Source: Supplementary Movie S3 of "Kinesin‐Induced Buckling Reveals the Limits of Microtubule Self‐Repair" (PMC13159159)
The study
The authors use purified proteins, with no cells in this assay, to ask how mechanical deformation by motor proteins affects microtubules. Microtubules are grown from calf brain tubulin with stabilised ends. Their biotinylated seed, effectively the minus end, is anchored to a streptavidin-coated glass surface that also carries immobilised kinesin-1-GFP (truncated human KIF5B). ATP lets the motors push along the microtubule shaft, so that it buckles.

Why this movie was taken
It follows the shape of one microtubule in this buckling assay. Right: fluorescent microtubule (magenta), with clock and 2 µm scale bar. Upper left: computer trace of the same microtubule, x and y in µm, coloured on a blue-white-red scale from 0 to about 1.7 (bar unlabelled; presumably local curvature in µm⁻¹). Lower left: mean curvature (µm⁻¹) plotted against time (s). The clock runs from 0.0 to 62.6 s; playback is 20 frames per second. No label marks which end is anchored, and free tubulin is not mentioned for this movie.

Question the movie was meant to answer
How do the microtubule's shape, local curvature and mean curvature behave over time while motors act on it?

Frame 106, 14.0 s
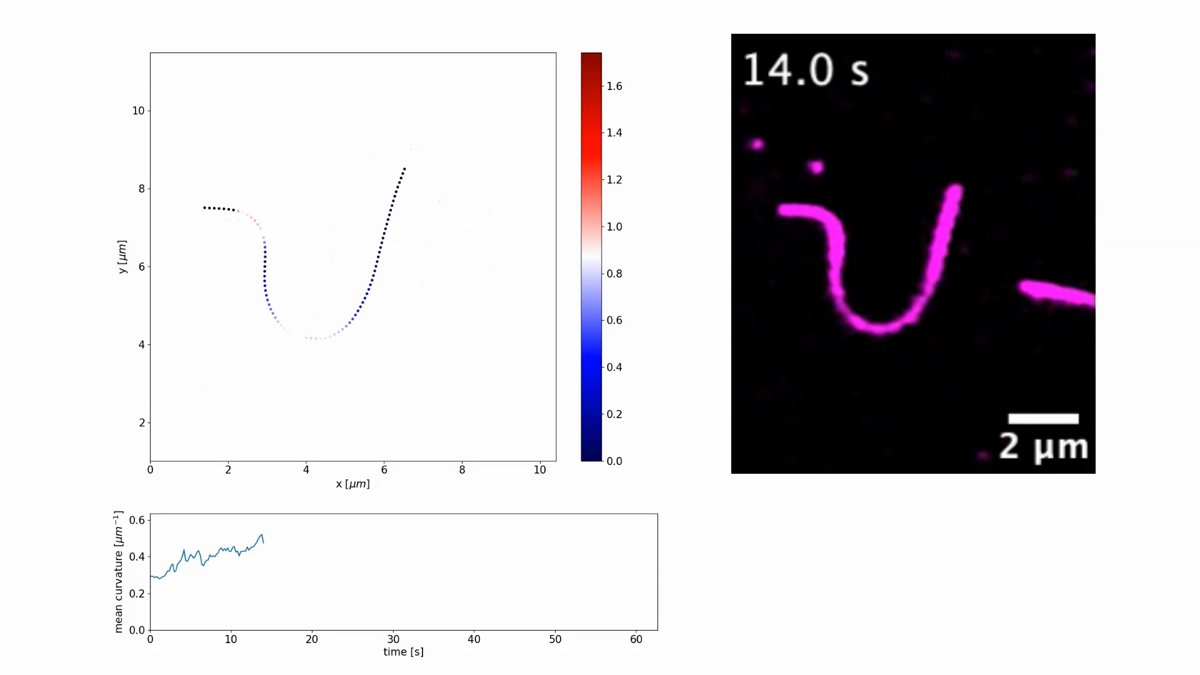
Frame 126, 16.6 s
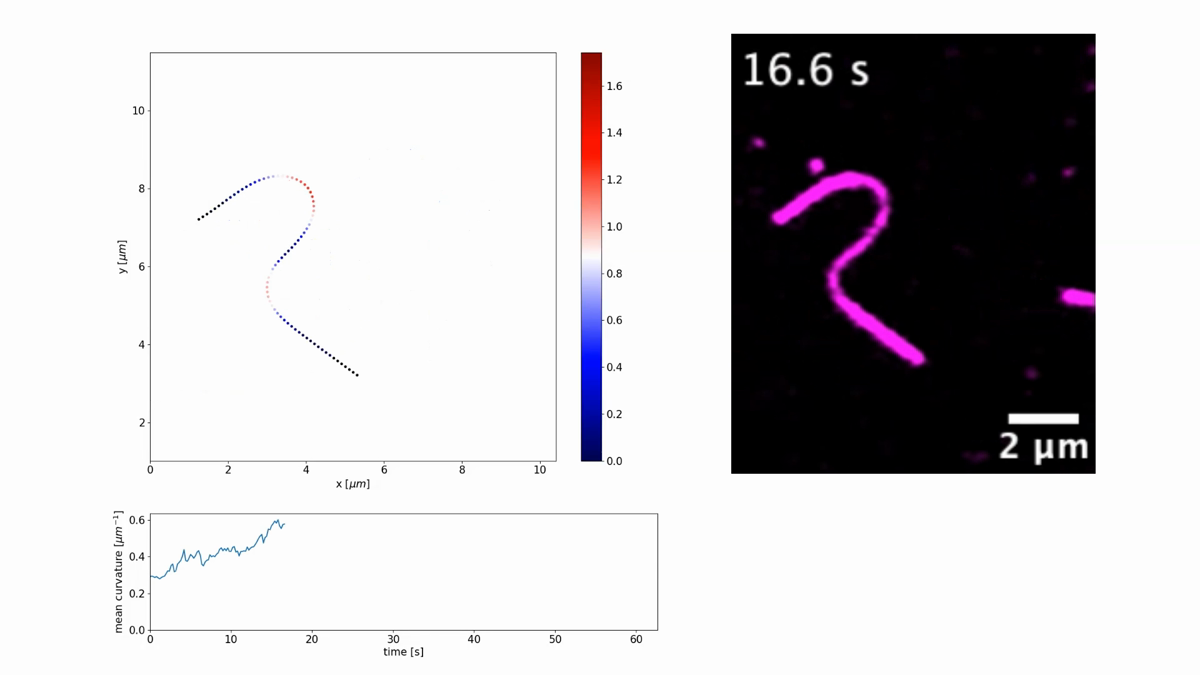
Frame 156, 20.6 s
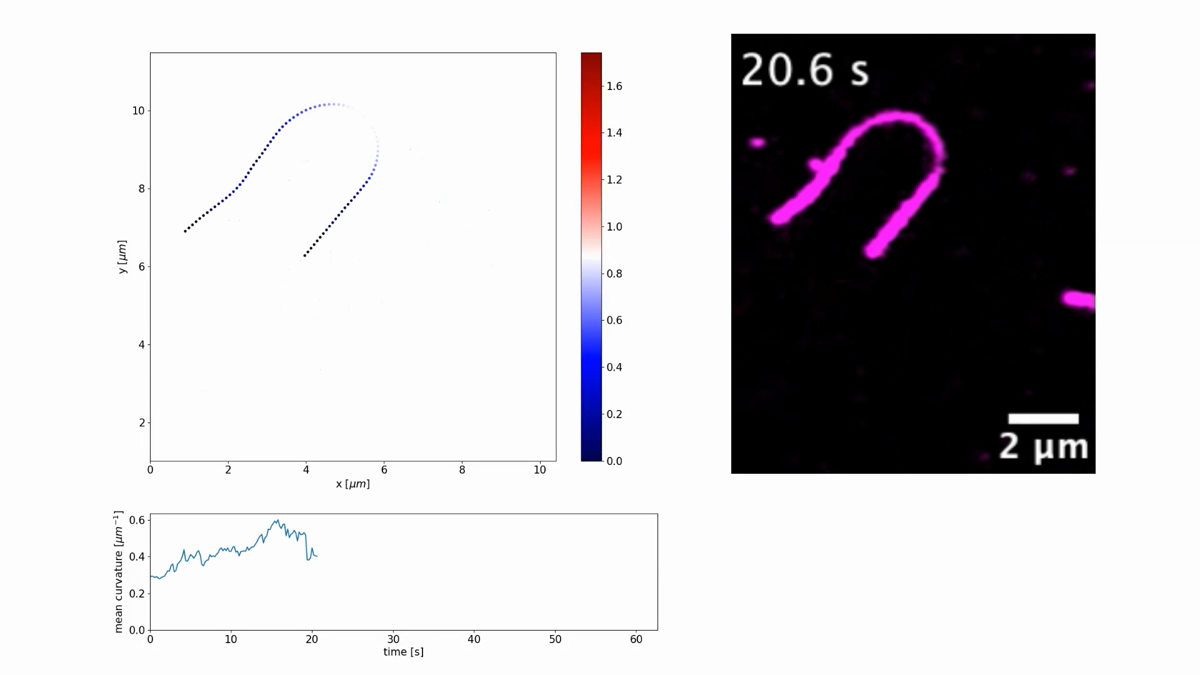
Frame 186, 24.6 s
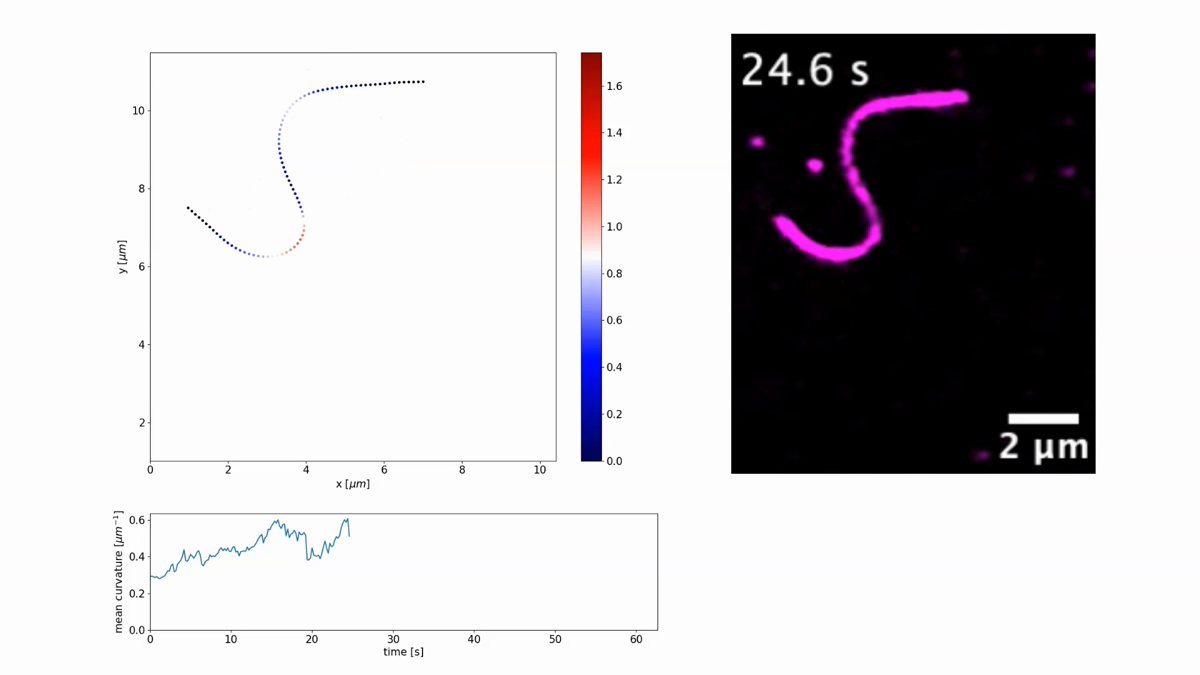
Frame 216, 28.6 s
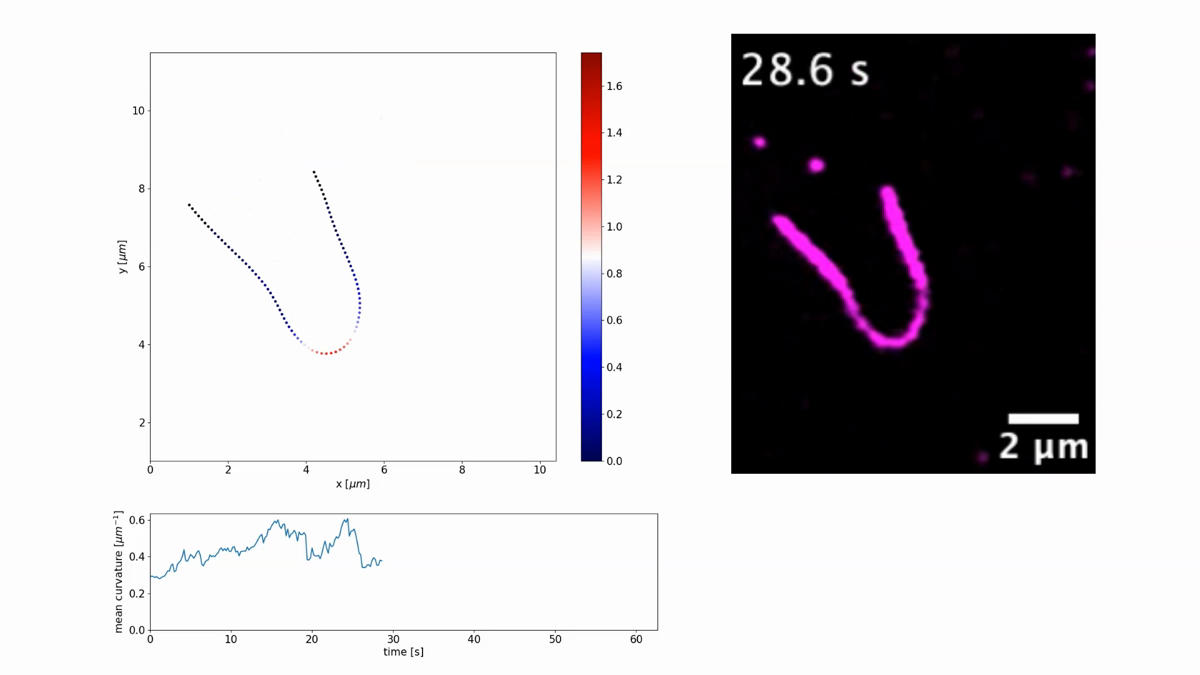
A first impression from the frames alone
Half-beats are longer when the anchored stretch keeps its direction than when it pivots. Seen: the bend reverses with little change in base direction (roughly 10-15°) during 34.4-44.4 s and 53.4-62.6 s. These half-beats last about 10 s and at least 9 s. When the base turns by tens of degrees (14-19, 19-27, 27-34, 44-49 and 49-53 s) they last about 4.5-8 s. The first reversal, with the base held straight until about 9 s, was also slow. Inference: the filament may switch between a pivoting base and one clamped by motor contacts, with the clamp setting the beat duration. Base rotation is then not essential for reversal. This goes beyond the pivoting-seed picture in the notes, but rests on very few half-beats.

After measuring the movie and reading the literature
Held base reverses too; slower-beat link weak
In one motor-driven microtubule anchored at one end, the bend sometimes reverses while the anchored stretch holds still, but a longer recording of the same filament gives only weak and method-dependent support for slower beats at those times.

The tests that would decide this, many filaments and kinesin imaged under the seed, cannot be run here. All experimental numbers come from one filament, and the duration link fails rank correlation at zero lag.

A microtubule fixed at one end and pushed by kinesin whips from side to side. The first reader noticed that its anchored stretch sometimes swings and sometimes keeps still, and that beats looked longer when it kept still.

The base behaviour is real. Base direction sits on plateaus and then turns by tens of degrees; during 34.4-44.4 s it changes by only 4 degrees while the bend reverses. Held half-beats are 1 of 6 complete ones in S3, and 5 of 16 or 6 of 17 in the longer S13 copy, depending on the definition. The authors' model fixes the first segment angle and reverses, but its base at 0.4-1.5 um swings in all 20 half-beats, so it does not reproduce a still base.

The duration claim is weaker. Half-beats with a turning base also last about 8 s, against 8.6-9.2 s for the one complete held half-beat in S3. S2 and S13 contain the same filament for longer. In S13 rank correlations were -0.19 and -0.33, neither significant. Without a long stall, one definition gave 17.0 s held against 12.5 s moving (p 0.04), the other 17.0 against 14.7 s (p 0.27); after S3 ends, p was 0.18 and 0.46. With the stall kept, p was 0.36 and 0.15. There are exceptions both ways, and an 8 s shift of the window reverses the sign.

A clamp that slows the drive is not supported: the free end is pushed back at about 1 um/s on the S3 clock in both kinds of half-beat. By inference only, the bend may start farther out when the base is held; this was read by eye. Who holds the base, motors or biotin bonds, cannot be seen.

A by-product: the same motion carries three clocks, S2 1.50 and S13 1.97 times S3. A passing microtubule glides at 1.38 um/s on the S3 clock but 0.70 on S13; the paper plots about 0.64. S3's seconds are probably about twofold too short.

Transient clamping near a pinned end is already proposed from simulations (PMC12056559), and waves in end-clamped microtubules are measured with dynein (PMC11483626). What is left is one filament in which held and turning episodes alternate. Figs 3, 4 and 6 were not viewed.

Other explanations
1. Motor contacts clamp the base and the clamp sets beat duration (about 0.15). For: base plateaus; the longest complete half-beat in S3 has a still base; mid-angle contrast p 0.04 without the stall; dynamic clamping in published simulations. Against: rho -0.14 to -0.33, none significant at zero lag; exceptions both ways; S9, whose anchor constraint never changes, gives rho -0.26 (p 0.27), as large; no clear slowing of axial speed. Motor contacts untested: no kinesin channel.
2. No link at all, small numbers and boundary choice (about 0.25). For: few serially dependent half-beats, truncated ends, results that depend on definition; shifting the base window by 8 s gives rho +0.57, p 0.018 for mid-angle. Against: held mean exceeds moving mean in all S13 comparisons at the 15 deg cut.
3. Changing biotin-streptavidin attachment along a long seed: not separable from 1, compatible with the best explanation. For: long bright segment, plateaus. Against: no direct evidence.
4. Artefact of tracing, repeated frames or clock (about 0.05). For: frame repeats and disagreeing clocks. Against: after a linear clock rescale, base angle from separate copies agrees to about 0.8 deg (S2) and 2.1 deg (S13). These are copies of one recording, so this tests the tracing, not the biology.

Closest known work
Nearest: PMC12056559 (passages read). Simulated filaments pinned at one end; motors near the pin exceed stall force and clamp transiently, turning rotation into beating. Same: transient clamping of the base in a pinned filament, expected by its authors for microtubules too. Differs: simulation only, actin/myosin parameters; in the passages read, no link from clamp episodes to individual half-beat durations. It also says experiments attributed beating to a second defect or an extended pinning area.
PMC11483626 (passages read): end-clamped microtubules driven by dynein, with travelling curvature waves, tangent-angle kymographs and millihertz frequency. Differs: motor and anchored end; no held/moving comparison in the passages read.
PMC8728166 (search abstract only): two clamped filaments beating.
PMC13159159 (source): oscillation with a fixed first segment in the model.
Left as new: held and turning base episodes measured within one kinesin-driven microtubule. The duration link is not established.

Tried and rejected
Lagged base windows (-4, 4, 8 s on the S13 clock): rho from -0.26 to +0.57 across definitions, sign not stable, no lag adopted; the +0.57 (p 0.018, mid-angle, 8 s) runs against the reader's claim. Motor slowing in held half-beats: not seen; the one slow window, 9-14 s (0.57 um/s), has a turning base. Instantaneous base turning against mid-filament turning: rho 0.37 at zero lag, -0.18 to 0.13 at other lags; base turning against signed axial velocity 4 s later -0.25; expected of one connected filament and serially dependent, not used. S9 as a still-base control: rejected, since its 0.4-1.5 um base swings 59-91 deg. First S2/S13 tracing lost the dim middle, replaced in a check. The S13 lysate filament and other S2 clips were not measured.

